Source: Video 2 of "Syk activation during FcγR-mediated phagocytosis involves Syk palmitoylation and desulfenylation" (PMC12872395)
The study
The authors use mouse RAW 264.7 macrophages, with or without Syk (CRISPR knockout, ΔSyk), and present IgG-opsonized targets that engage the Fc gamma receptor. They examine how cysteine modifications of Syk relate to its function in phagocytosis.

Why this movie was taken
It follows hydrogen peroxide (H2O2) in living ΔSyk cells; a companion movie shows wild-type cells. Cells express LifeAct-HyPer7, an H2O2 probe that binds actin filaments. Opsonized sheep red blood cells (SRBCs) were added at 37°C, and recording was made when an SRBC contacted a macrophage. Single panel, live confocal: each pixel is the ratio of 530 nm emission at 490 versus 420 nm excitation, in false colour on a 0-1 scale; a higher ratio means more H2O2. Weak signal was removed by a threshold. The ratio image has no separate SRBC channel. One image every 20 s for 10 min (30 frames). No clock, colour key or scale bar in the frames.

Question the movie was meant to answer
In a macrophage lacking Syk, does the H2O2 signal change after contact with an opsonized SRBC, and if so when and where?

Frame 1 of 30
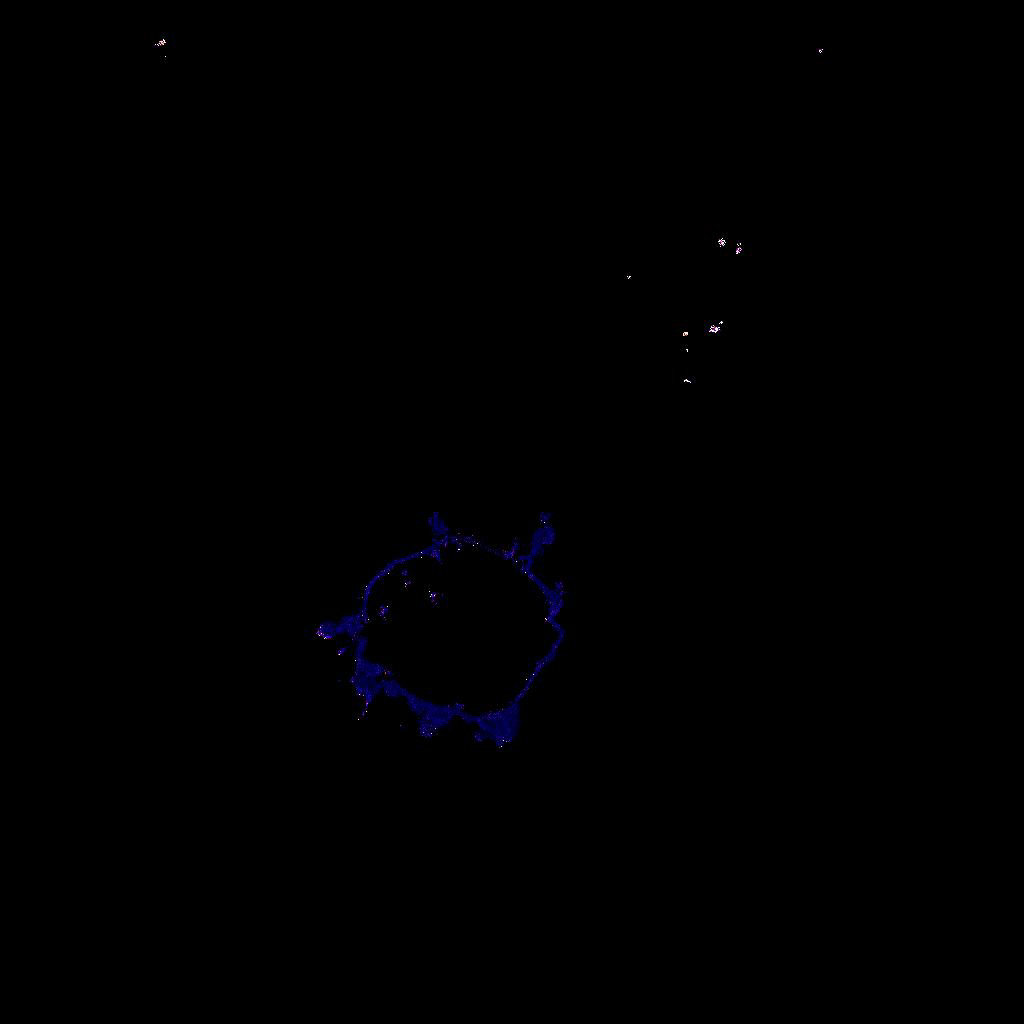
This Syk-knockout macrophage is at rest with respect to H2O2: the actin-bound HyPer7 reports a uniformly low ratio around the whole cortex, with no side of the cell standing out. Because LifeAct ties the probe to filaments, the signal follows the thin cortical actin shell and the broader ruffles and knobbed protrusions extending from it. The interior is blank because little probe there passes the threshold, so cytosolic H2O2 cannot be judged. The isolated high-ratio pixels, at dim edges, in a few internal spots and away from the cell, are probably ratio noise where signal is weak rather than local oxidant.

In macrophages generally, IgG on a target clusters Fc gamma receptors, Src-family kinases phosphorylate their ITAMs, and Syk docks there and relays the signal to PI3K, PLCγ and Rac. These drive actin into a phagocytic cup and help activate NADPH oxidase, whose superoxide dismutates to H2O2, which can re-enter the cell and oxidize cysteines. Removing Syk tests whether oxidant can still rise at the actin cortex without that relay. The protrusions show that actin remains organized and can build extensions without Syk. The SRBC is invisible here, so which of them, if any, touches it is unknown.

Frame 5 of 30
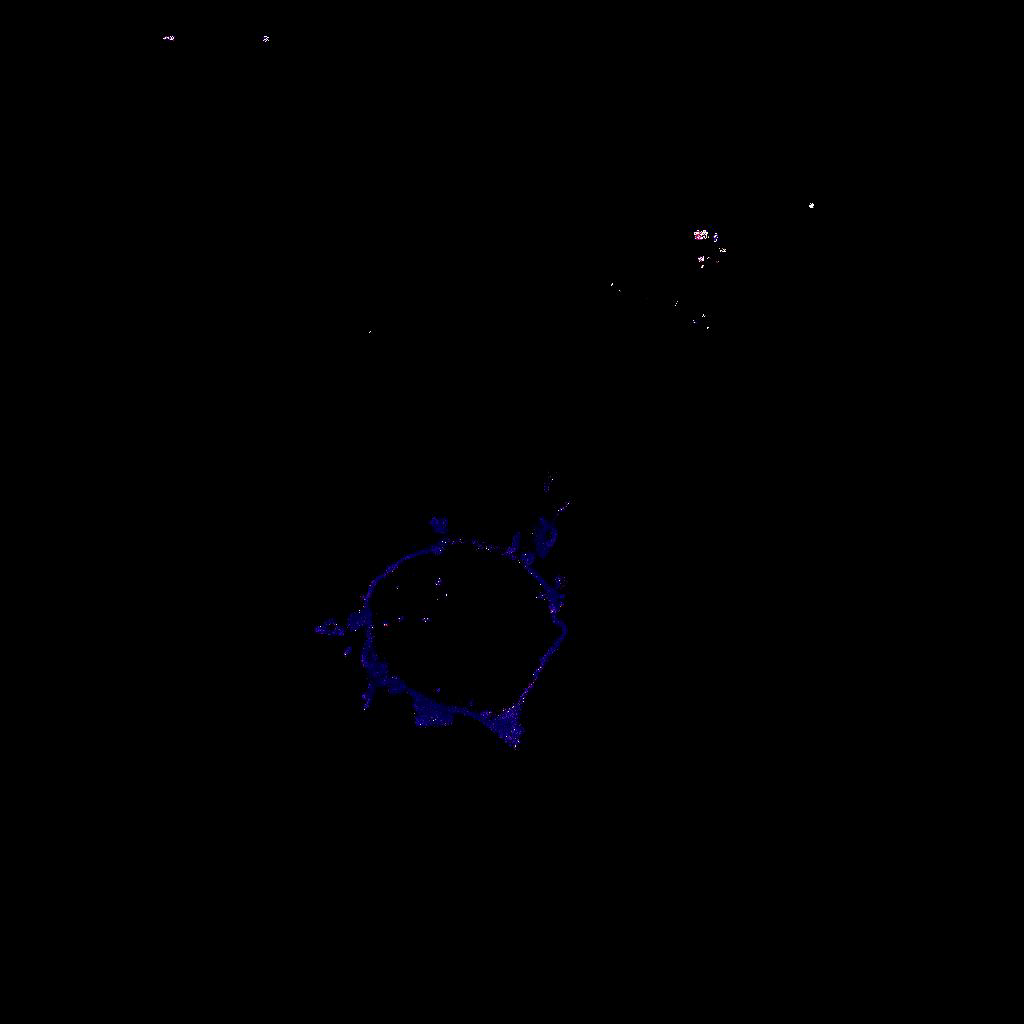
Over these 80 s the Syk-deficient cell keeps remodelling its actin, while H2O2 stays at its resting level around most of the cortex. The exception is the tapering ruffle opposite the knobbed protrusions and the thin cortex leading to it: HyPer7 there rises from about 0.04 to 0.06 on the 0-1 scale, and the share of pixels above 0.1 goes from almost none to about 8%. The other broad ruffle does not change. The rise is small and speckled, so it may be mild local oxidant or a noisier ratio where that ruffle holds less probe; its spread through one ruffle makes it more than a few stray pixels.

The actin itself is active: two knobbed protrusions on different sides of the cell open into small rings, and faint strands appear beyond one of them and persist, probably a thin extension growing or moving into the focal plane. The rings are most likely ruffle edges folding into macropinocytic-type cups. They span at most about a sixth of the cell's width, probably too small to enclose a whole SRBC, though a cup cut near its edge cannot be excluded. Contact still cannot be placed.

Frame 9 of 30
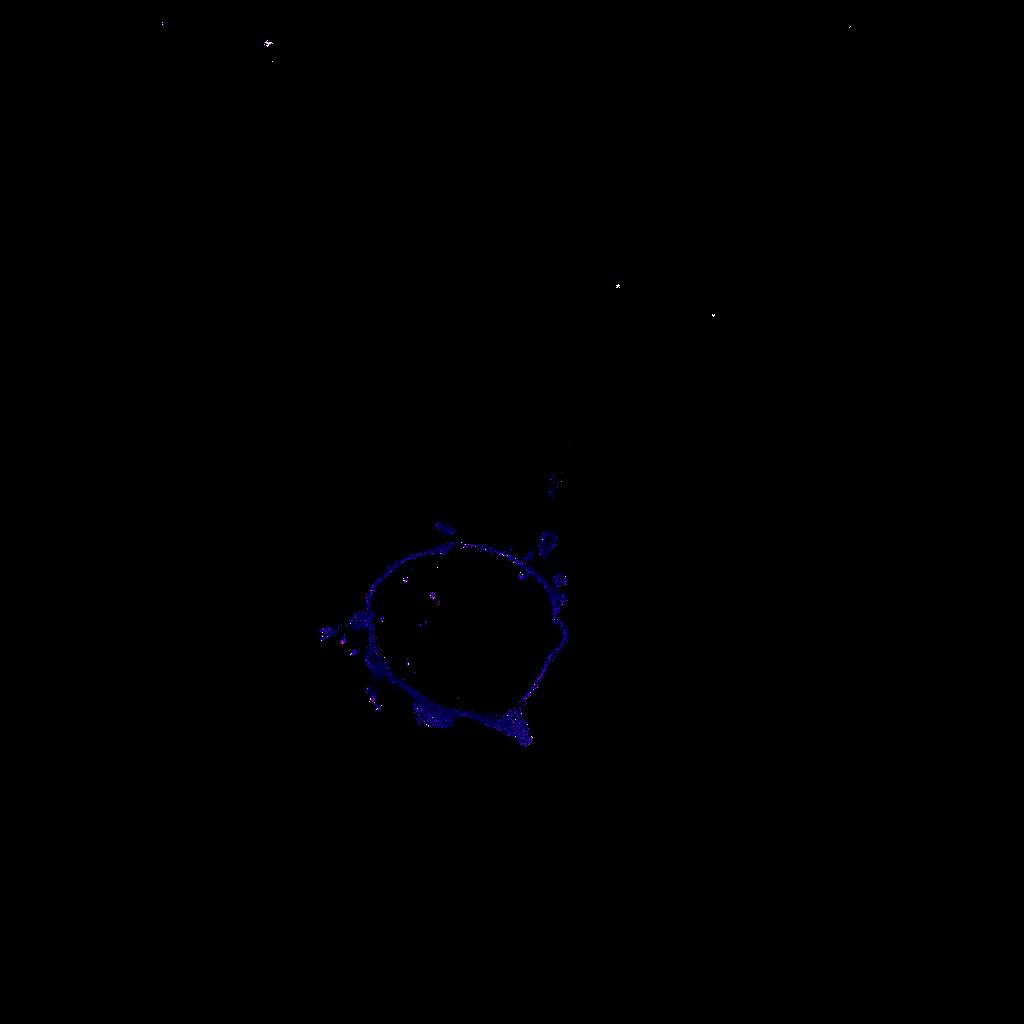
The Syk-deficient macrophage keeps H2O2 low at its cortex through 160 s, with a slight regional difference. The tapering ruffle holds the small rise it gained by 80 s, with 8-10% of its pixels above 0.1, while the other broad ruffle and most of the cortex stay near their starting ratio. Individual bright pixels change place from frame to frame, but they keep falling in this ruffle, so it is a weak, lasting feature and does not grow in this interval.

Actin turnover continues locally while the cell body holds its outline. On one flank the small ring breaks up and shrinks to a compact knob with fragments beside it. The ring on the opposite flank stays open but neither widens nor moves inward, and the strands beyond it fade. This weakens the idea of closing macropinocytic cups; folded ruffles cut in cross-section fit at least as well. Neither ring becomes a recognizable phagocytic cup.

The internal spots keep recurring in the same half of the cell, so some may be real, dim actin patches, perhaps on endosomes, though their high ratios remain unreliable. SRBC contact still cannot be placed, so this low signal does not yet show a failed response.

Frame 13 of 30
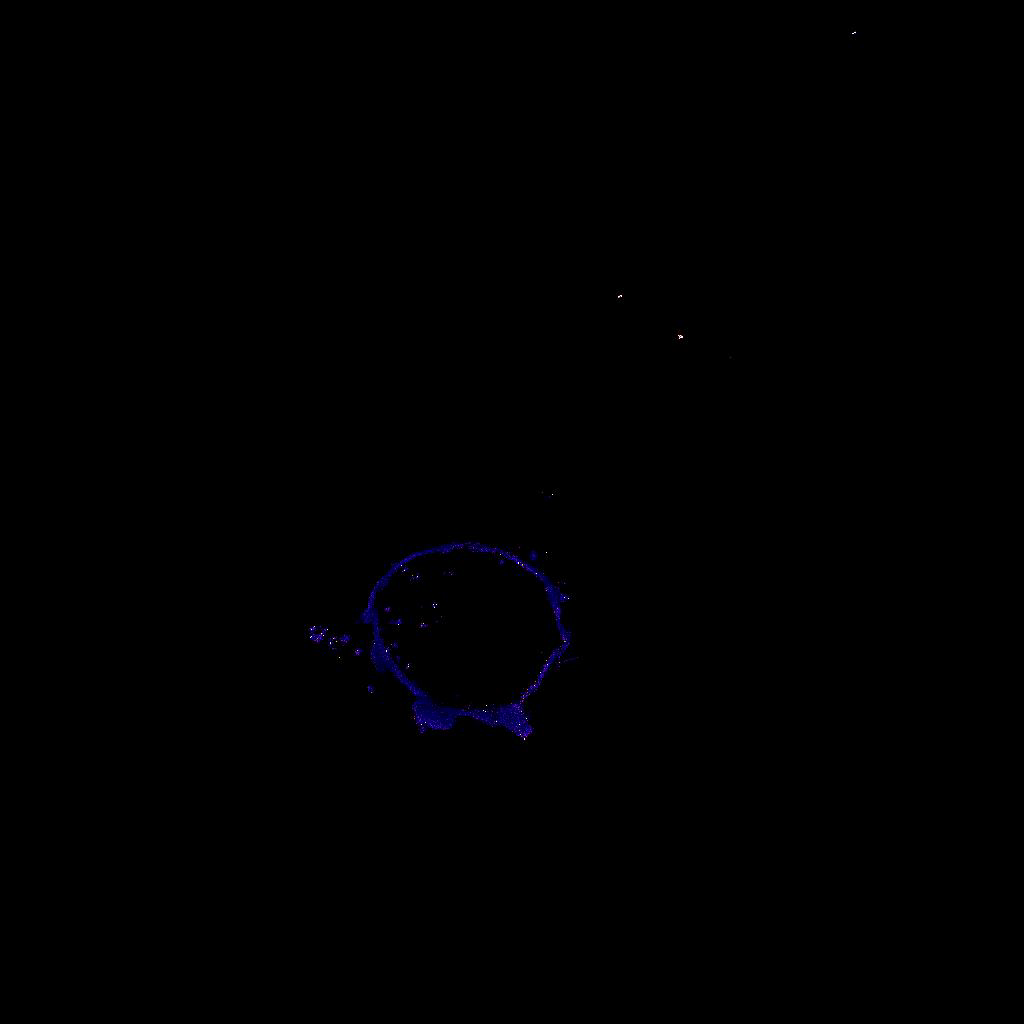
The Syk-deficient macrophage is losing many of its peripheral actin protrusions from this plane, while cortical H2O2 stays low through 240 s. HyPer7 creeps up slightly around the whole shell, from about 0.04 at the start to 0.05, and the tapering ruffle keeps its small lead without building further. The ring on one flank breaks up within about 40 s, the small patch over the neighbouring cortex disappears, and nearby knobs shrink against the shell. Because the cortex and the two broad ruffles stay in view, a large whole-cell focus shift is unlikely. Ruffles are probably disassembling or bending out of the section, and none leaves a cup at the cortex.

On the opposite flank, the compact knob briefly reopens into a flattened ring, then fragments again as the actin patch at its base thins. This fits a moving, folded ruffle better than steady closure. High-ratio pixels cluster on that ring, but it is thin and dim, and HyPer7 in the thicker actin at its base stays low, so a real local oxidant rise there is unproven. The internal spots persist in the same half of the cell, supporting real dim actin patches. SRBC contact remains unplaced.

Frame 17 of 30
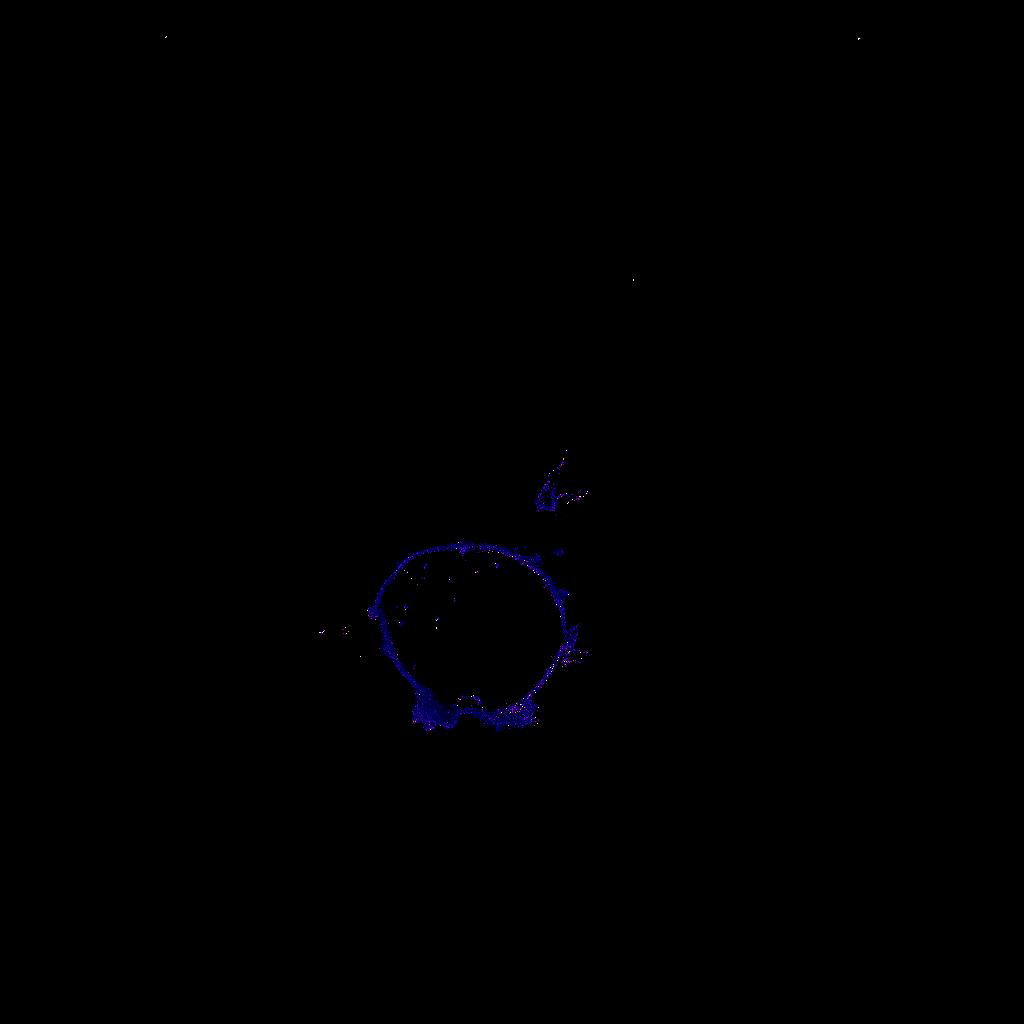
The Syk-deficient macrophage shifts its actin protrusions around the periphery while H2O2 stays low through 320 s. On one flank the folded ruffle shrinks to a few specks and the actin patch at its base thins, as expected for disassembly, though movement out of the plane could contribute. On the opposite flank a small, branched ruffle builds at the cortex. Beyond the cell, a loop with two fine strands appears within about 40 s and then holds its shape. It is probably a section through a long, folded protrusion with thin filopodia-like extensions, although its link to this cell is out of view.

Between the two broad ruffles the cortex now bows inward, and a faint arc appears inside it in the latest frame. This could be a shallow cup or a fold; the bow is wide but too shallow to hold a whole SRBC. The tapering ruffle beside it flattens and broadens, and a small cluster of raised HyPer7 pixels appears at its inner margin, where signal had been slightly higher since 80 s. About 8-10% of its pixels now exceed 0.1, against 2-4% in the other broad ruffle. That supports a weak regional rise, but it is slight, and SRBC contact there is unproven.

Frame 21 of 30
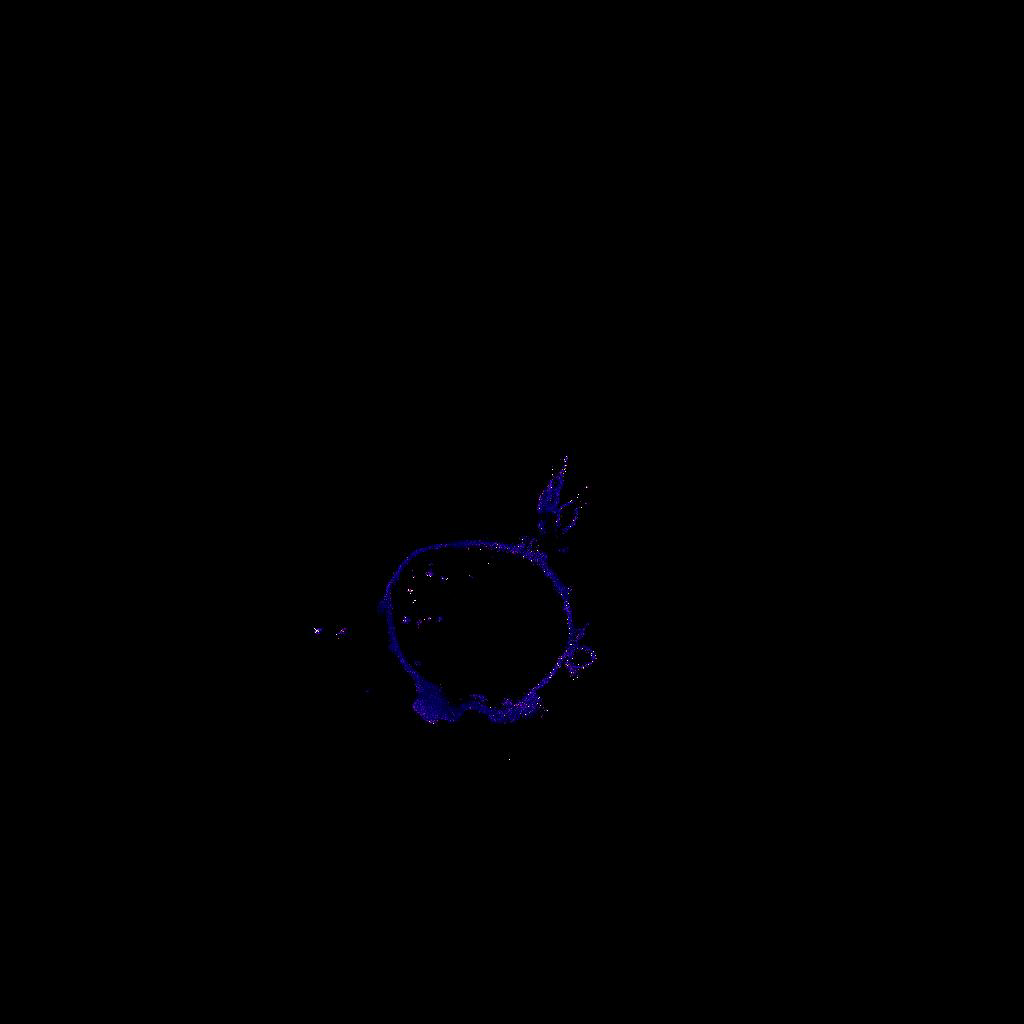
The Syk-deficient macrophage concentrates actin remodelling on one flank, and its slight HyPer7 rise is strongest on the same side through 400 s. The small branched ruffle curls over within about 60 s and closes into a ring about a sixth of the cell's width. A ruffle folding back on itself, or a macropinocytic-type cup, fits best; the ring still lies outside the cortex and looks small for a whole SRBC. Its bright HyPer7 pixels lie on a thin, dim rim, so they alone do not establish an oxidant rise.

Beyond the cell, the remote loop fills in and lengthens while a second, curved strand forms beside it, and a small ruffle rises from the facing cortex. They may belong to one sheet-like protrusion, but no connection is visible. The opposite cortex flattens and draws slightly inward, suggesting mild contraction or a shape change.

Between the broad ruffles, the inward bow and inner arc persist without becoming a deep cup. In the tapering ruffle beside them the raised pixels increase to about 13% near 360-380 s, then ease to 11%, while the other broad ruffle stays at 3-5%. H2O2 may therefore be slightly higher along this flank, although thinner, noisier probe could look similar. SRBC contact remains unplaced.

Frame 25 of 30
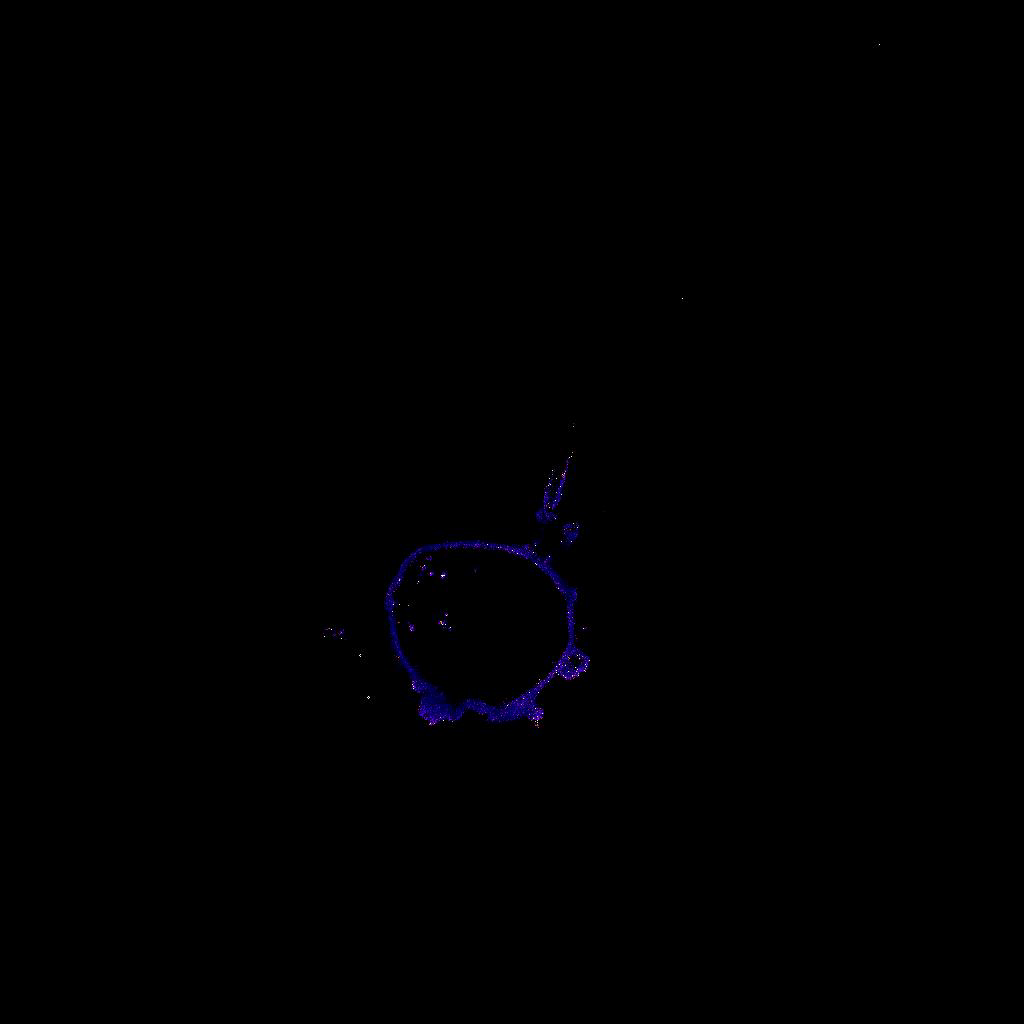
The Syk-deficient macrophage draws its small actin ring against the cortex, and its HyPer7 ratio reaches its highest level so far, although still low, at 480 s. Around the shell the typical ratio has crept from about 0.04 at the start to 0.06. The increase is larger along the flank with the ring and the tapering ruffle: the ruffle reads about 0.07 with 16% of its pixels above 0.1, and a small knob at its tip is also raised, while the far cortex stays near 0.05. This is a gradual, regional rise rather than a focal burst. Mild oxidant, slow probe drift and noisier ratios in thin actin could all contribute.

The ring stays open for about 60 s as it shifts inward; in the latest frame its rim thickens and the lumen narrows. This revives a closing macropinocytic-type cup as an explanation, though a collapsing folded ruffle or a changed section through it could look the same. The ring has not entered the cell. HyPer7 stays raised on this denser rim, with about a quarter of its pixels above 0.1, so dim signal alone explains it less well.

On the neighbouring flank, the remote protrusion thins to paired strands and its companion shrinks to a knob as the facing ruffle subsides. Between the broad ruffles the bow remains but its inner arc is no longer distinct, favouring a fold. SRBC contact remains unplaced.

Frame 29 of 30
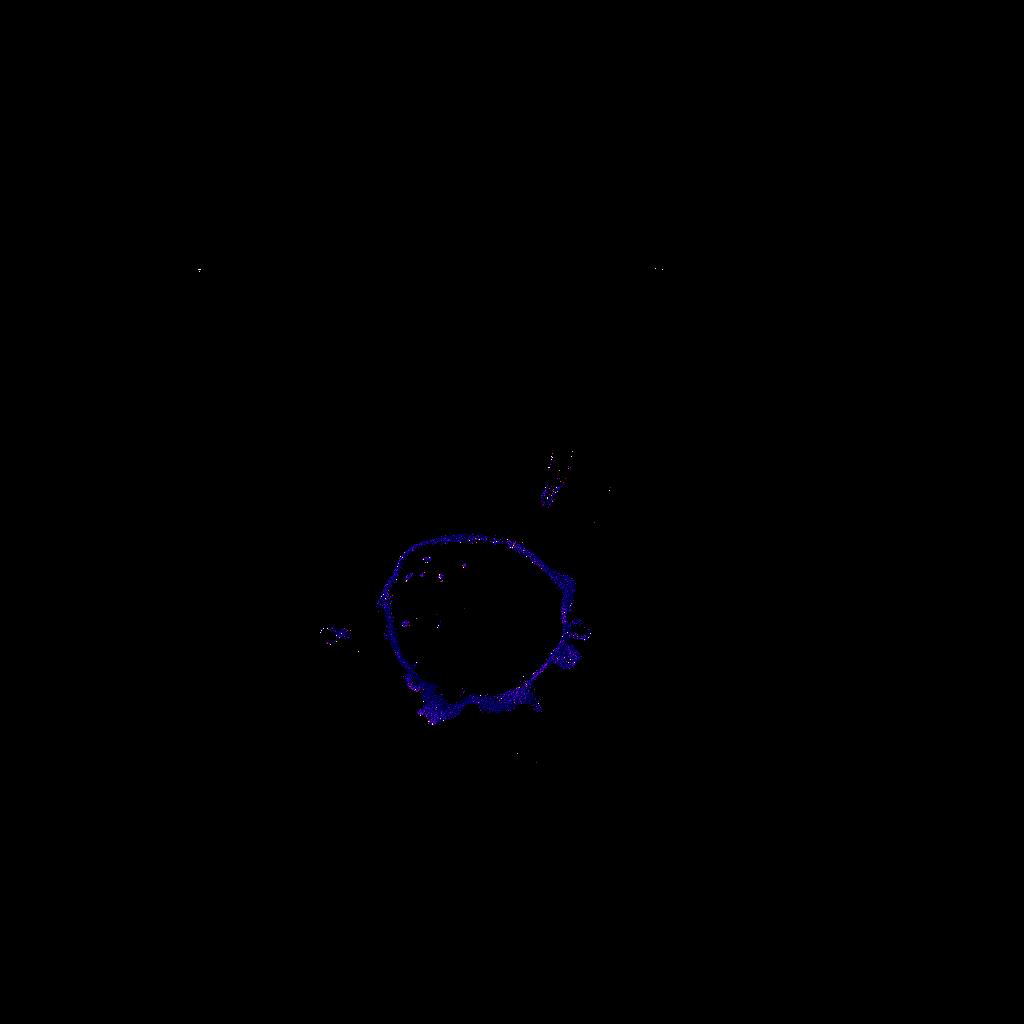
The Syk-deficient macrophage collapses its small actin ring into a solid patch against the cortex, and the slight HyPer7 rise on that flank eases by 560 s. In the tapering ruffle the share of pixels above 0.1 falls from about 16% to 8%, and around the ring from a quarter to an eighth. The lumen narrows and is gone by the latest frame, but no ring-shaped vesicle appears inside the cell, so a folded ruffle collapsing, or a section through its base, fits better than completed uptake. Most of the solid patch reads low, so the higher ratio belonged mainly to the thin rim or was brief.

The rest of the shell holds a ratio near 0.055, a little above its start, so H2O2 has not returned fully to the first level if the small drift is real.

Next to the patch, a new thin loop forms within about 40 s, and the cortex a little further along builds a broad, low-ratio actin swelling. The knob on the tapering ruffle withdraws, the remote protrusion shortens and its companion knob vanishes. Actin assembly therefore continues without Syk, but no deep cup is visible. This fits a weak or missing Fc-receptor oxidant response, though the unseen SRBC contact leaves Syk's role unproven.

